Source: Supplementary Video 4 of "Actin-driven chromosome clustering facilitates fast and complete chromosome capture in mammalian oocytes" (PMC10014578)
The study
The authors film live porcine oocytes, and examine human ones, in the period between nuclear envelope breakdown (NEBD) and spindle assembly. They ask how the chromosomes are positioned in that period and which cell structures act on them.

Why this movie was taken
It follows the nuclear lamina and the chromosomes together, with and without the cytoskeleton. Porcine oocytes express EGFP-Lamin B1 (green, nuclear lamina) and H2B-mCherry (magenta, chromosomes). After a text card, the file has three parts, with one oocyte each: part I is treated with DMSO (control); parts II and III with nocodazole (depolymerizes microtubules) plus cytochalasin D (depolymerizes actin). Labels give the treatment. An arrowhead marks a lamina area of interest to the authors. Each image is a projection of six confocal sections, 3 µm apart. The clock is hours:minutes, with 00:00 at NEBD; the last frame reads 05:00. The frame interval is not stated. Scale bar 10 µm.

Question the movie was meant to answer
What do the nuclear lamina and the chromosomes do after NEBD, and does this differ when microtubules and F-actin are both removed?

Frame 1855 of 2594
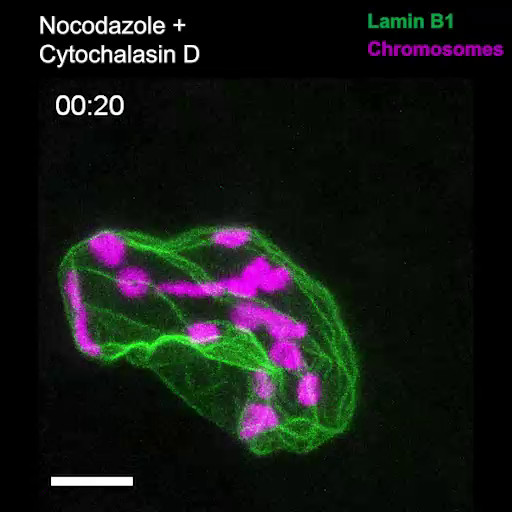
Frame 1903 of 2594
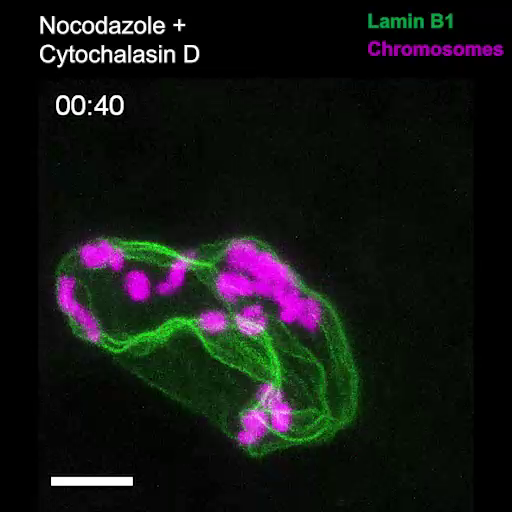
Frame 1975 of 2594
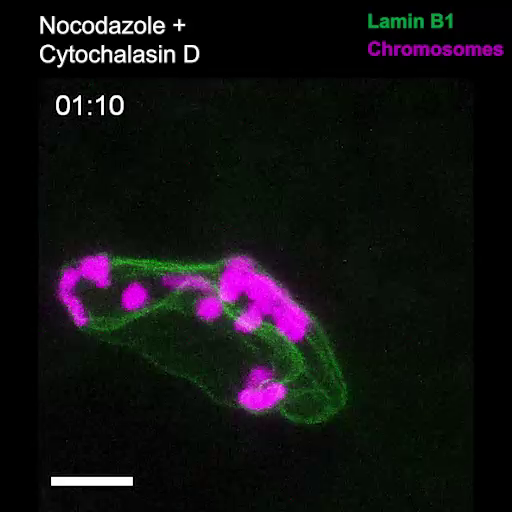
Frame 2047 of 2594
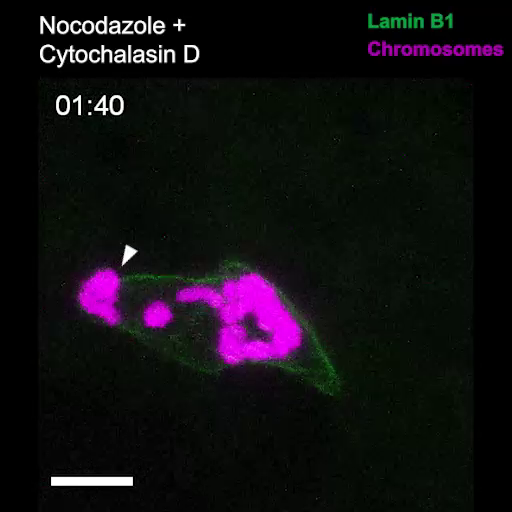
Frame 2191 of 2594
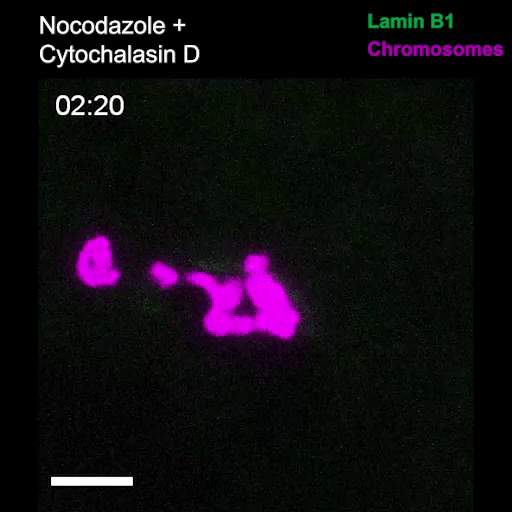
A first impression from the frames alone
Approach of the outlying group stops when its lamina strand lets go. Seen: a nearly straight lamin B1 strand reaches the outlying group at 01:40. By 01:50 the lamina edge is bowed and ends short of it, and it then withdraws. The overall chromosome span had been falling but stays near 28 µm from 01:40 to 02:20. Inference: a continuous lamina under tension transmits the long-range gathering force. Lamin B1 fades throughout, so local depolymerization or general loss of contractility could give the same timing.

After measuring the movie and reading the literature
Stranded chromosomes stop as lamina lets go
In one pig egg cell lacking actin and microtubules, an outlying chromosome group stopped approaching the others within the same ten minutes as the shrinking nuclear lamina let go of it, but gathering of the other chromosomes nearly stalled then too, so the release may not be the cause.

The decisive tests, cutting the lamina and matching stops to breaks over many oocytes, could not be run. One that could be run partly opposes the first reader's inference. So the observation stands (one event, in the one non-clustering oocyte filmed) and the cause is open.

After nuclear envelope breakdown pig oocytes gather their chromosomes with actin and microtubules. Without both, half still manage it, and the authors suggest the persisting, shrinking lamina does it. Part III shows a failure.

Real sampling is 10 minutes, as each image is held for many frames. Chromosome span falls from 38.7 µm at breakdown to 27.6 at 100 min and then stays at 27.4-28.5 to 300 min. Measured against the other chromosomes, which removes drift, the outlier approaches until about 105 min and then does not. Some of the earlier loss is the outlier itself becoming compact, so the late approach is only 2.5-3 µm.

At 100 min a straight strand of lamina reaches the outlier. At 110 it is bowed and ends short. A lower tip still meets a pointed tail of the outlier until about 120 and is gone by 130, after which the group rounds up. Lamin behind the outlier was always weaker than behind the main mass and faded first (10 against 55 at 100 min, 3 against 36 at 120), while lamin between the two was still about 28 above background. This fits a bag opening behind the group and slipping off at least as well as a tether snapping, although green beside saturated magenta is not fully trustworthy.

Against a purely local stop, the other chromosomes slowed at the same time: their radius of gyration fell at 0.064 µm/min before 110 min and 0.007 after. They may have been jammed, but the free single chromosome slowed too. Clear compaction between 200 and 240 min came after lamin was undetectable, so some merging needs no visible lamin. Part II clusters while lamina surrounds its chromosomes, in one oocyte; an automatic contact test there was uninformative. No other movie opened shows lamin with these drugs.

I give local release and general loss of gathering equal odds, 40% each. The paper already marks this spot, 'where nuclear lamina disappears', in an oocyte that does not cluster. The figures opened do not plot it. Related human-cell work attributes gathering by envelope remnants to actomyosin. What remains new is a small time course, not a mechanism.

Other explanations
(1) General loss of gathering, 40%. For: radius of gyration of the rest slows from -0.064 to -0.007 µm/min at the same time; the single chromosome also slows (14.4, 12.8, 11.2 µm from the rest at 80, 90, 100 min; 11.5, 11.0, 11.4, 10.8 at 110-140; a check, threshold 120); lamin fades throughout; the upper contact goes but a lower one remains after the approach has ended. Against: the main mass was already compact and may simply have been jammed; the lamina edge keeps withdrawing after 110 min, though withdrawal and dissolution cannot be told apart.
(2) Taut tether snapping (the first reader's 'strand'), about 20% as the form of release. For: straight at 100 min, bowed at 110, chromatin tail. Against: lamin behind the outlier was lost first, and the edges belong to one bag. Recoil cannot be measured at 10 min; the outlier shift at 100-110 min is shared by the mass.
(3) Another force, with lamina only a marker, about 15%. For: the rest compacts clearly from 200 to 240 min (span 17.6 to 13.7 µm), after lamin is undetectable (about 150-160 min), so some merging needs no visible lamin. Residual actin or microtubules were not checked in this oocyte.
(4) Artefact, under 5% for the plateau: relative distances remove drift and the arrowhead is masked. The far-side dimness is less safe, because green next to saturated magenta is depressed and part of the bag may lie outside the 15-µm projection.

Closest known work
PMC10014578 (source, opened): nearest. Same oocyte, same marked lamina loss, same lamina hypothesis. Left as new: only the time course, the two-step release and the simultaneous slowing of the others.
PMC6634967 (opened, passages): actomyosin on envelope remnants of human mitotic cells contracts and reduces chromosome scatter. Same logic of a shrinking shell; differs in needing actomyosin, here drugged.
PMC13258745 (opened, passages): with nocodazole, scatter rises slightly after 15 min, 'probably because chromosomes ... scattered again after the nuclear envelope remnants were lost'. Same idea that loss of the shell ends confinement; differs in cell type and force.
PMC7028370 (opened, passages): starfish oocytes, actin pries lamina from membranes; no lamina-driven gathering in the passages read.
PMC5788506, PMC7328010: abstracts only.

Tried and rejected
'A chromosome still inside the lamina kept gathering' as evidence for local release: rejected as strong evidence after a check, since the others slowed too and the clear late merging came after lamin was invisible. Part II lamina-gap test: every component sits at the 0.27 µm floor at all 9 times, which in a projection is uninformative; in Part II lamina still surrounds the chromosomes by eye only. Lamina hull area, low-threshold tip position and the lamina span in a check are contaminated by background. Early Part I/II chromosome spans fail because chromosomes are dim. Recoil of the outlier: the 100-110 min shift is shared by the mass; the later 1.2 µm rise in distance is not claimed as recoil. Far-side lamin was retested farther from the chromatin, because the near shell reads below background (down to -5): the trend holds at 4-8 px, but at 8-12 px it is near background from 60-70 min. 8 of 10 literature searches used; none showed lamina-driven gathering without actin and microtubules other than the source.

